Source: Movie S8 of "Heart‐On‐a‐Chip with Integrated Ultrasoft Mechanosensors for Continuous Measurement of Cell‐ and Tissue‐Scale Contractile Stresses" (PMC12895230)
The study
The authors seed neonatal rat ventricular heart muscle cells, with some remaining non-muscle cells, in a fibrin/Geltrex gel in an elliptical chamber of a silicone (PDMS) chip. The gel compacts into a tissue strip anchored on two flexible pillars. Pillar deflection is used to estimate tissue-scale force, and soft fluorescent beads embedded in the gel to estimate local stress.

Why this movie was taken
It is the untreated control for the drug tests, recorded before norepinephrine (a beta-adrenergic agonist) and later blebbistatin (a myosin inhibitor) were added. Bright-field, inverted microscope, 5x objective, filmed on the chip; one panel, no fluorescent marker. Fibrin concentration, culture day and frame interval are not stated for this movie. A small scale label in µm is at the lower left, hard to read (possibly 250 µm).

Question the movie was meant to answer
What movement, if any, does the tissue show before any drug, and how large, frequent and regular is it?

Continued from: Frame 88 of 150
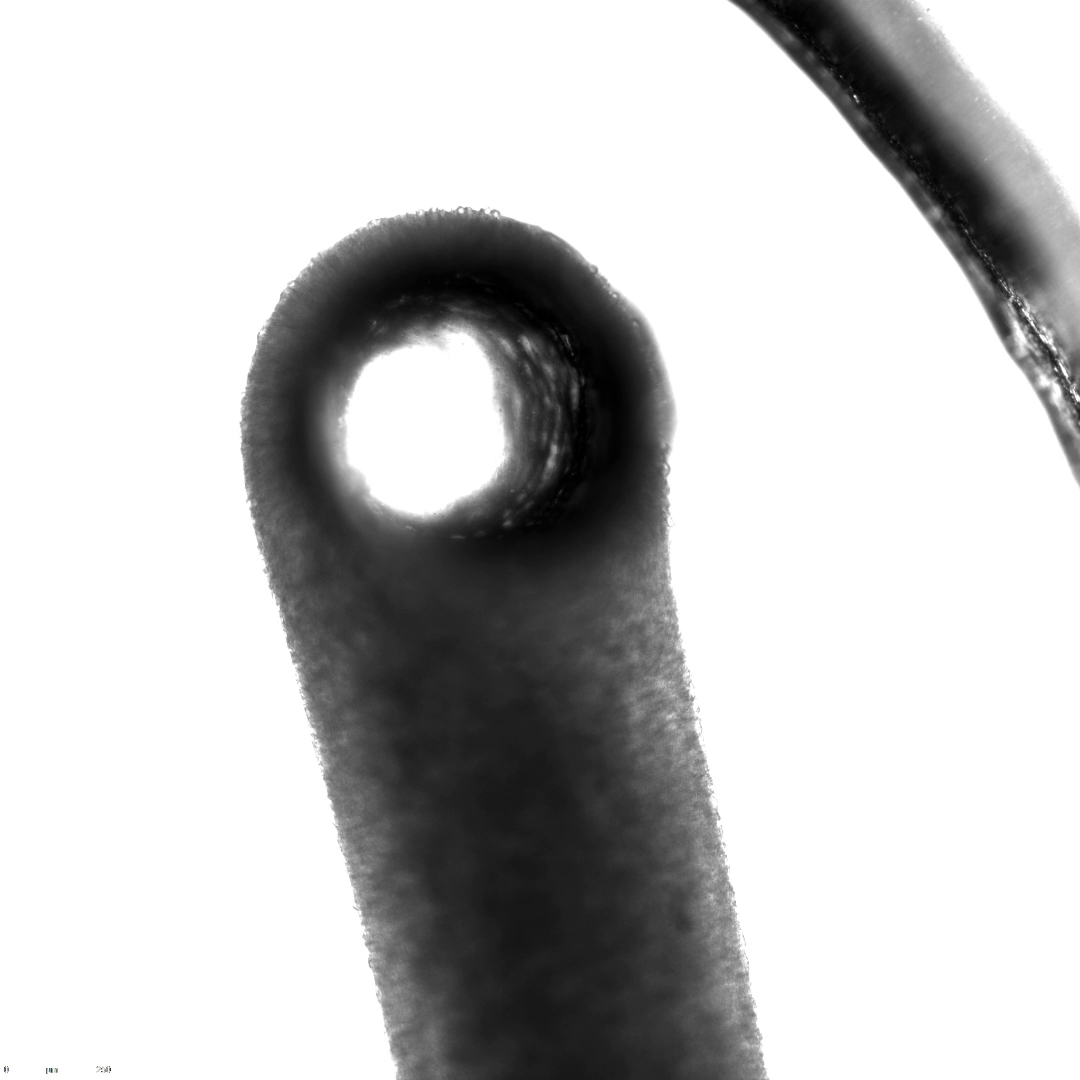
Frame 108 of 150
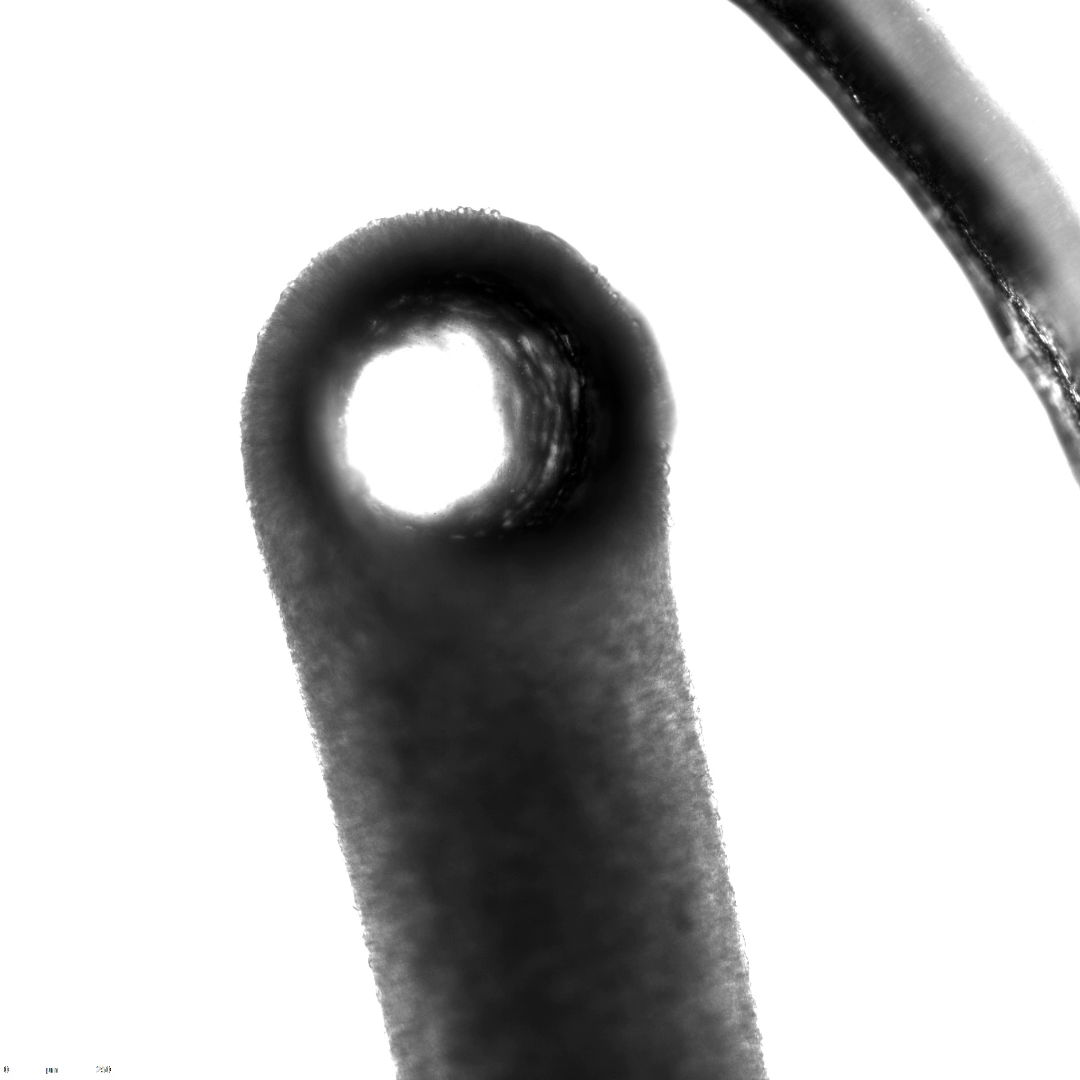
The strip stays at rest. The pillar opening, the tissue loop and the strip edges hold their baseline position throughout, so the cardiomyocytes produce no detectable pull on the anchor. About 37 frames have now passed since the third onset, well beyond the first interval of about 25. A beat near frame 96 would have been caught, because earlier twitches kept the pillar displaced for four or five frames.

The short first interval has therefore not recurred, while this pause is still shorter than the second one of about 45. The tissue may have settled into a slower rhythm, with its spontaneously active cells now taking longer to reach threshold, or the timing may simply be variable. An onset near frame 116 would favour the first reading; an earlier or much later one would favour the second. The unchanged baseline also shows that no slow contracture or loss of resting tension is developing between beats.

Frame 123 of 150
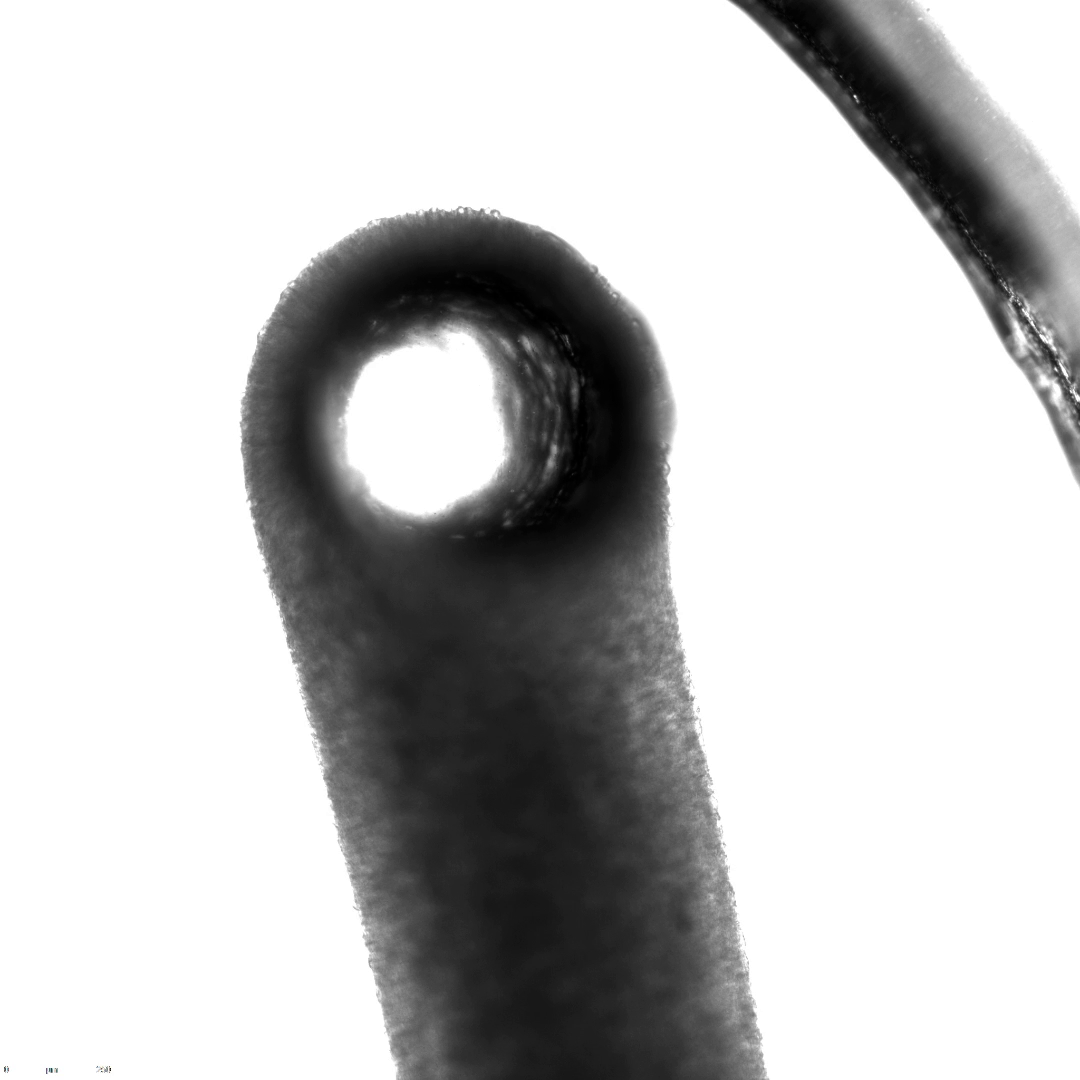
The strip is still at rest and the fourth beat has not come. The pillar opening, the tissue loop and the strip edges keep their baseline position throughout, and an onset near frame 116 would have been caught, because earlier twitches held the pillar displaced for about five frames. About 52 frames have now passed since the third onset, so the tissue has not settled at the 45-frame interval. A 25-frame pacemaker that skips single beats would have fired near frame 121, but a few frames of jitter, as in the previous interval, would keep it possible.

The intervals so far, about 25, 45 and more than 52 frames, grow longer each time. The spontaneously active cells may be slowing, perhaps through cooling on the stage or a falling pacemaker drive, or they may simply fire at variable times; three intervals cannot separate these. The cardiomyocytes probably remain excitable, lacking a trigger strong enough to spread, but only another beat would show that.

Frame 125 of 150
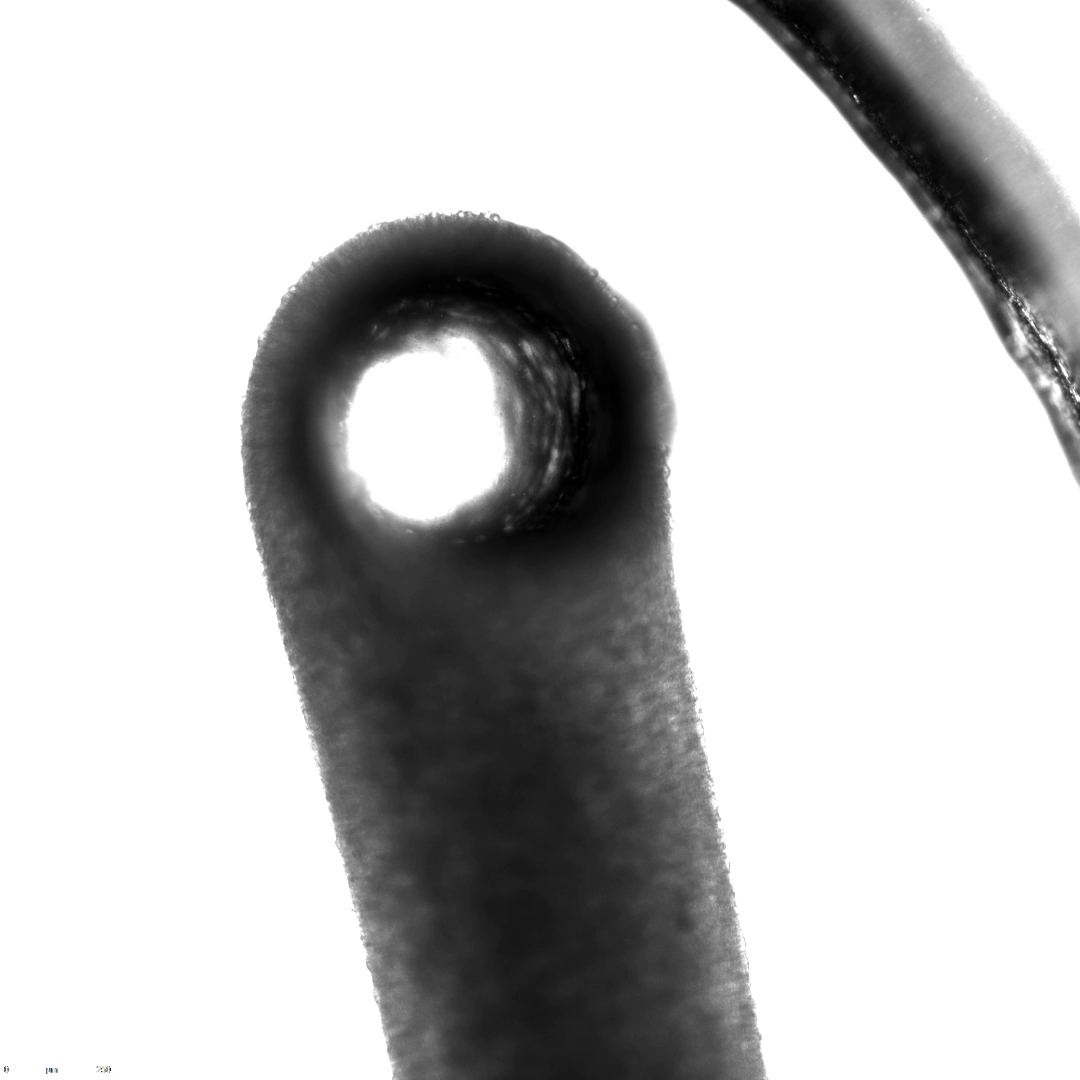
The strip has begun its fourth beat. The cardiomyocytes draw the pillar opening toward the strip's out-of-view end by about 1% of its width in the first frame and 3.4% by the second, while the chamber wall stays still. In the first frame the loop moves inward while the visible far part of the strip slides toward the pillar; in the second the far strip reverses. The muscle near this pillar has thus shortened first again, which favours a trigger that repeatedly arises near this end or reaches it early, although uneven stiffness along the strip remains possible. The heart muscle stayed excitable through the long pause and was probably waiting for a trigger that could spread.

The size is already similar to the earlier beats, although the peak may not have been reached. The longest pause so far has produced no obviously stronger pull.

The onset falls about 53 frames after the third, giving intervals of roughly 25, 45 and 53. This keeps gradual slowing possible; the last two intervals average about twice the first, so skipped beats from a source with a few frames of jitter would also fit.

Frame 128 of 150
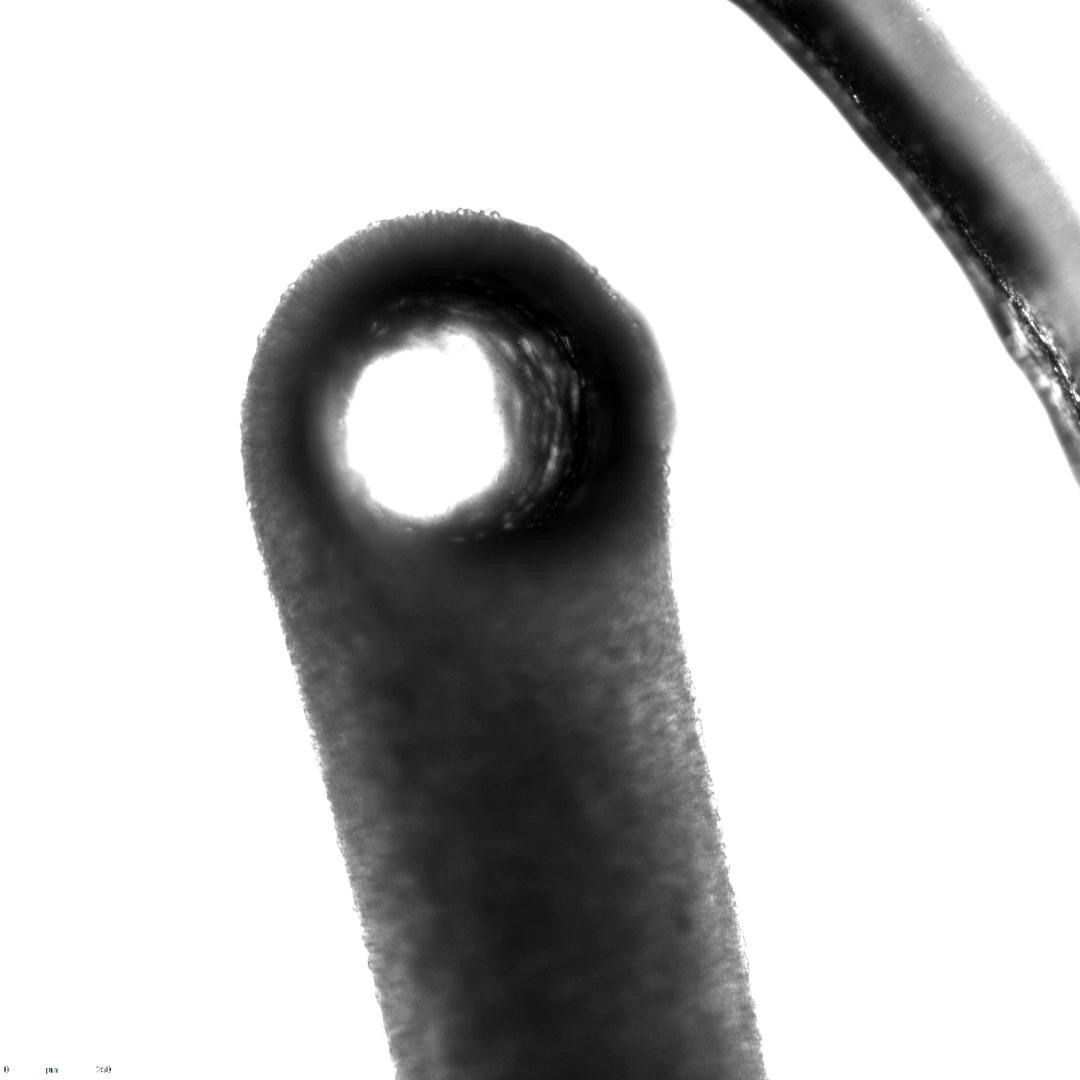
The strip is relaxing from its fourth beat. The cardiomyocytes hold the pillar at its most inward position, about 3.4% of the opening's width, for two frames after the last note with no further pull; the second of these is a repeated image, so the true plateau is shorter. In the last frame the pillar opening moves back outward by nearly 2%; the outer loop follows less, the far part of the strip lags behind both, and the chamber wall stays still. The last note therefore caught the beat at its full size, much like the earlier ones.

Calcium is probably being returned to the sarcoplasmic reticulum and extruded, letting myosin release actin while the bent pillar pulls the strip back out. The longest pause has produced neither an obviously stronger twitch nor a slower release, so the contraction and calcium-removal machinery seems steady while its trigger varies. Nearly half of the inward pull still remains, so recoil is unfinished.

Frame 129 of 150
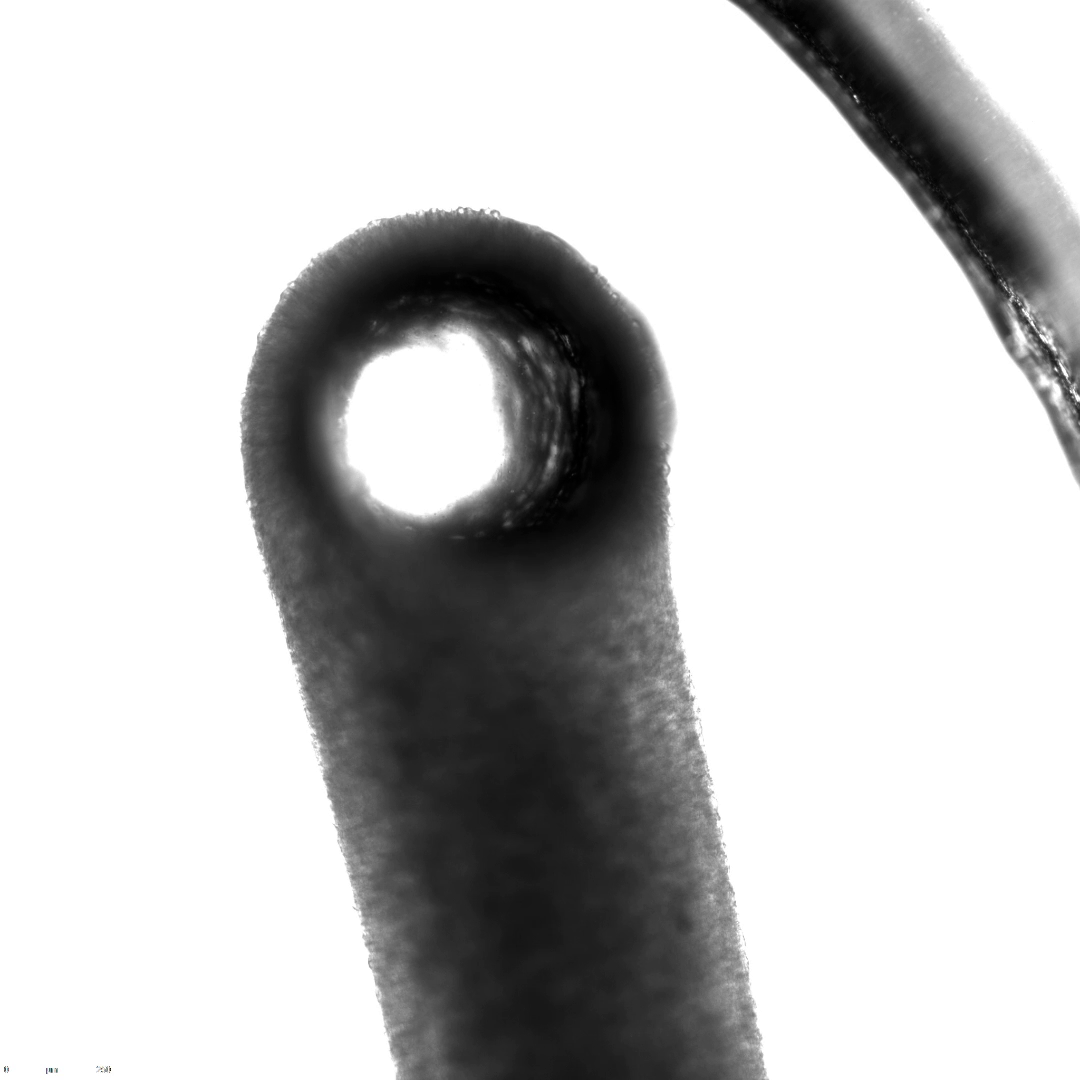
The strip is finishing its relaxation from the fourth beat. In this single frame the pillar opening moves outward, away from the strip's out-of-view end, by about 1.2% of its width. The outer loop moves back as well, by somewhat less, and the chamber wall stays still. Added to the nearly 2% already recovered, this leaves only about a tenth of the inward pull.

The fast release followed by a smaller step repeats the third beat's ending, about five frames after onset. By now the cardiomyocytes have probably cleared most of the released calcium, leaving few myosin heads holding actin. The nearly straight pillar has little force left to pull the strip outward, although late-relaxing cells or viscous matrix recovery could also contribute. Twitch duration thus stays about the same at this sampling, even after the longest pause; still frames must confirm the return to baseline.

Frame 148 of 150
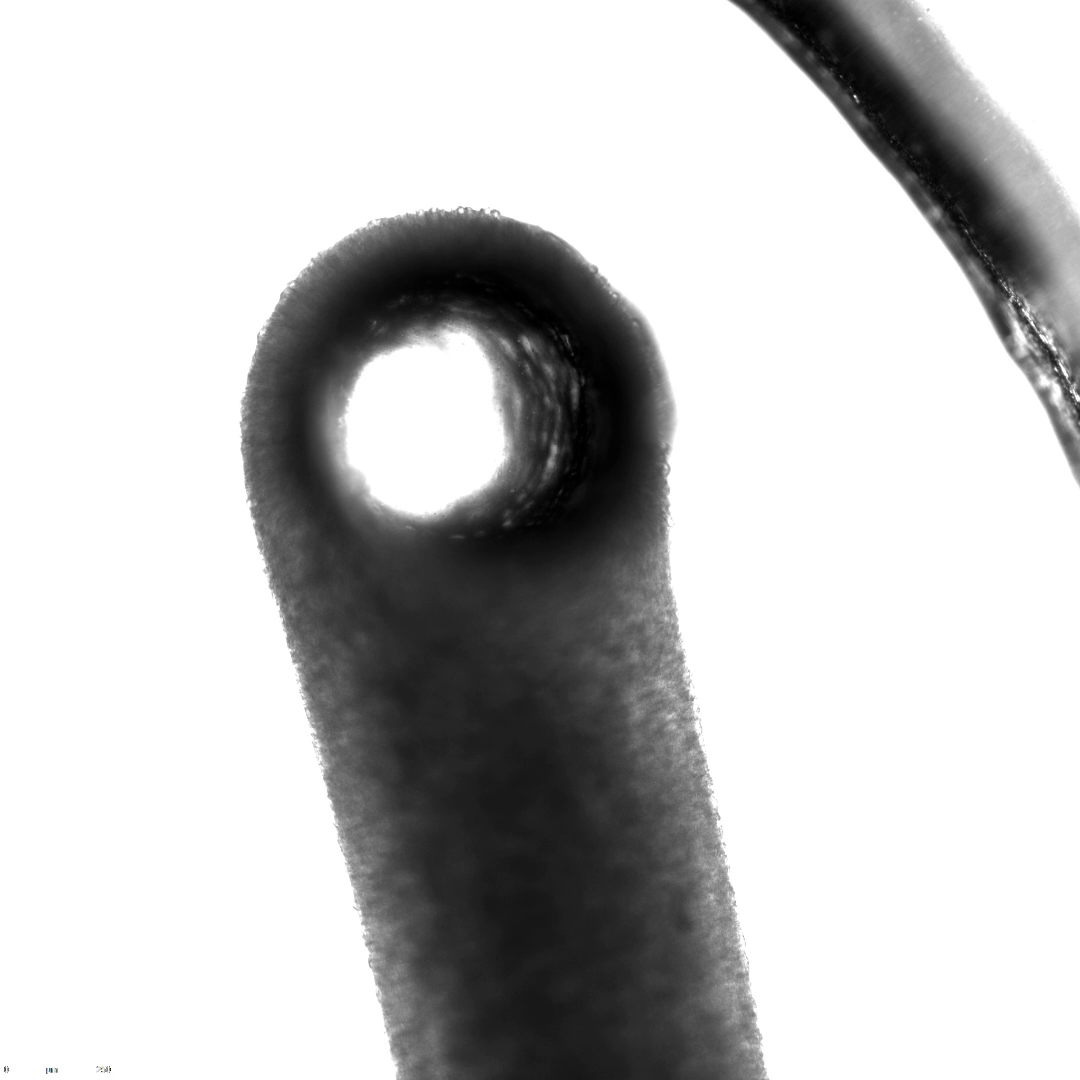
The strip is at rest after its fourth beat. The pillar opening, the tissue loop and the strip edges recover the last tenth of the excursion in the first frame or two, then hold one position apart from the same faint outward tail seen after earlier beats. No early extra beat follows; a twitch lasting four or five frames would have been caught. Only about 24 frames have passed since the fourth onset, so this quiet cannot separate gradual slowing from variable firing or skipped beats.

Before any drug, then, the tissue has given four brief twitches of nearly equal size, about 3.4 to 3.6% of the opening's width, at irregular intervals. Calcium handling and myosin force thus appear steadier than the trigger, probably a small set of spontaneously active cells. The opening stays off-centre even at rest, so active twitching does not cause that offset.

Against this baseline, norepinephrine would be expected to raise beat rate and perhaps force. Blebbistatin should suppress the twitch, and may lower resting tension by also inhibiting non-muscle myosin.

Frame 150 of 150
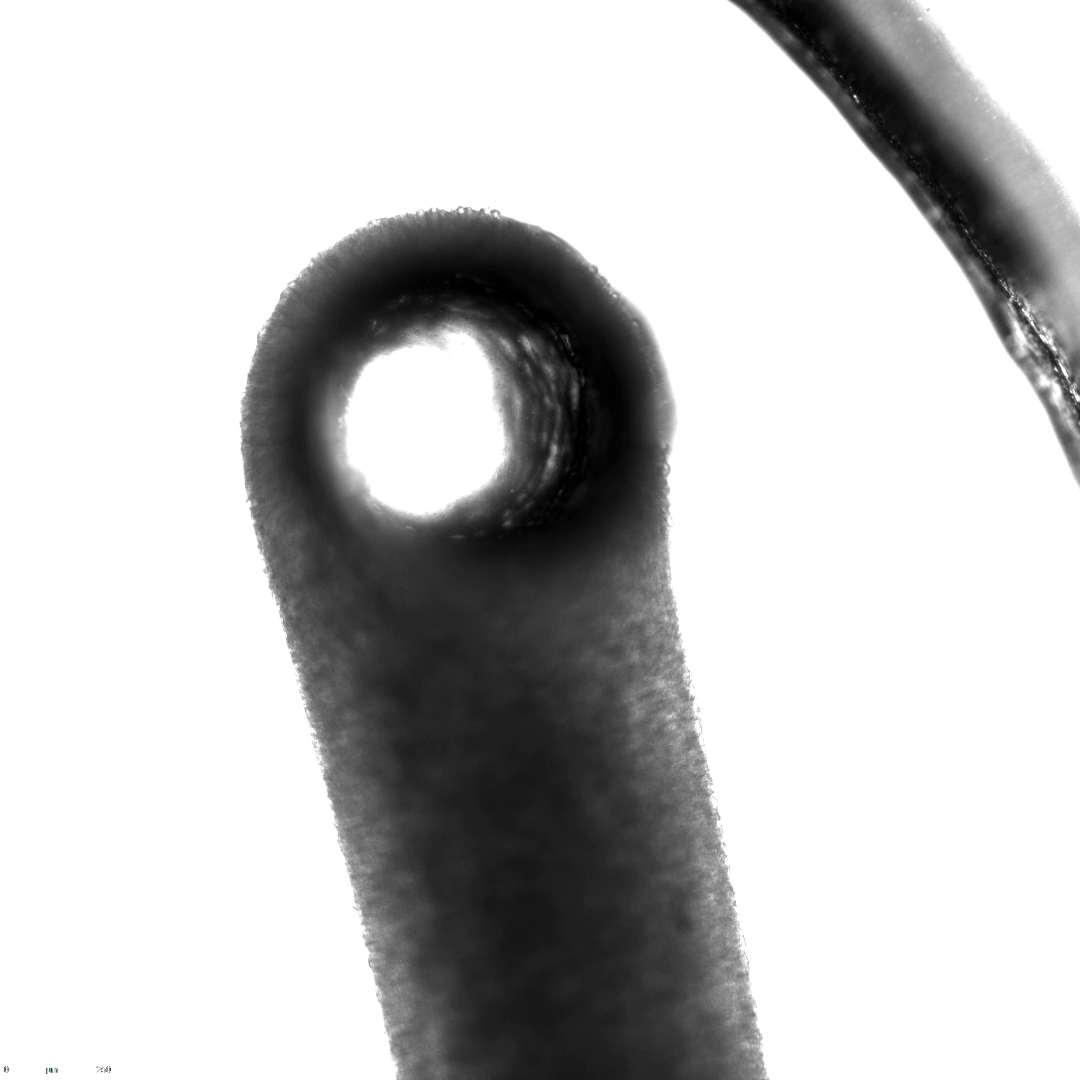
The strip stays at rest as the recording ends: the pillar opening, the tissue loop and the strip's internal texture hold their baseline position, so the cardiomyocytes produce no detectable fifth pull. About 26 frames have passed since the fourth onset, so the short first interval of about 25 has only just been reached without a beat. A few frames of jitter would allow this, so gradual slowing, skipped beats and variable firing remain unseparated.

Over the whole control, the tissue was clearly twitching for only about 25 of 150 frames. It probably spent the rest with calcium low and the strip held taut by resting tension, waiting for a trigger that could spread. With only three uneven intervals, a small rate change under norepinephrine would be hard to distinguish from this natural variation. Twitch size is a steadier reference, within the limits of coarse sampling.

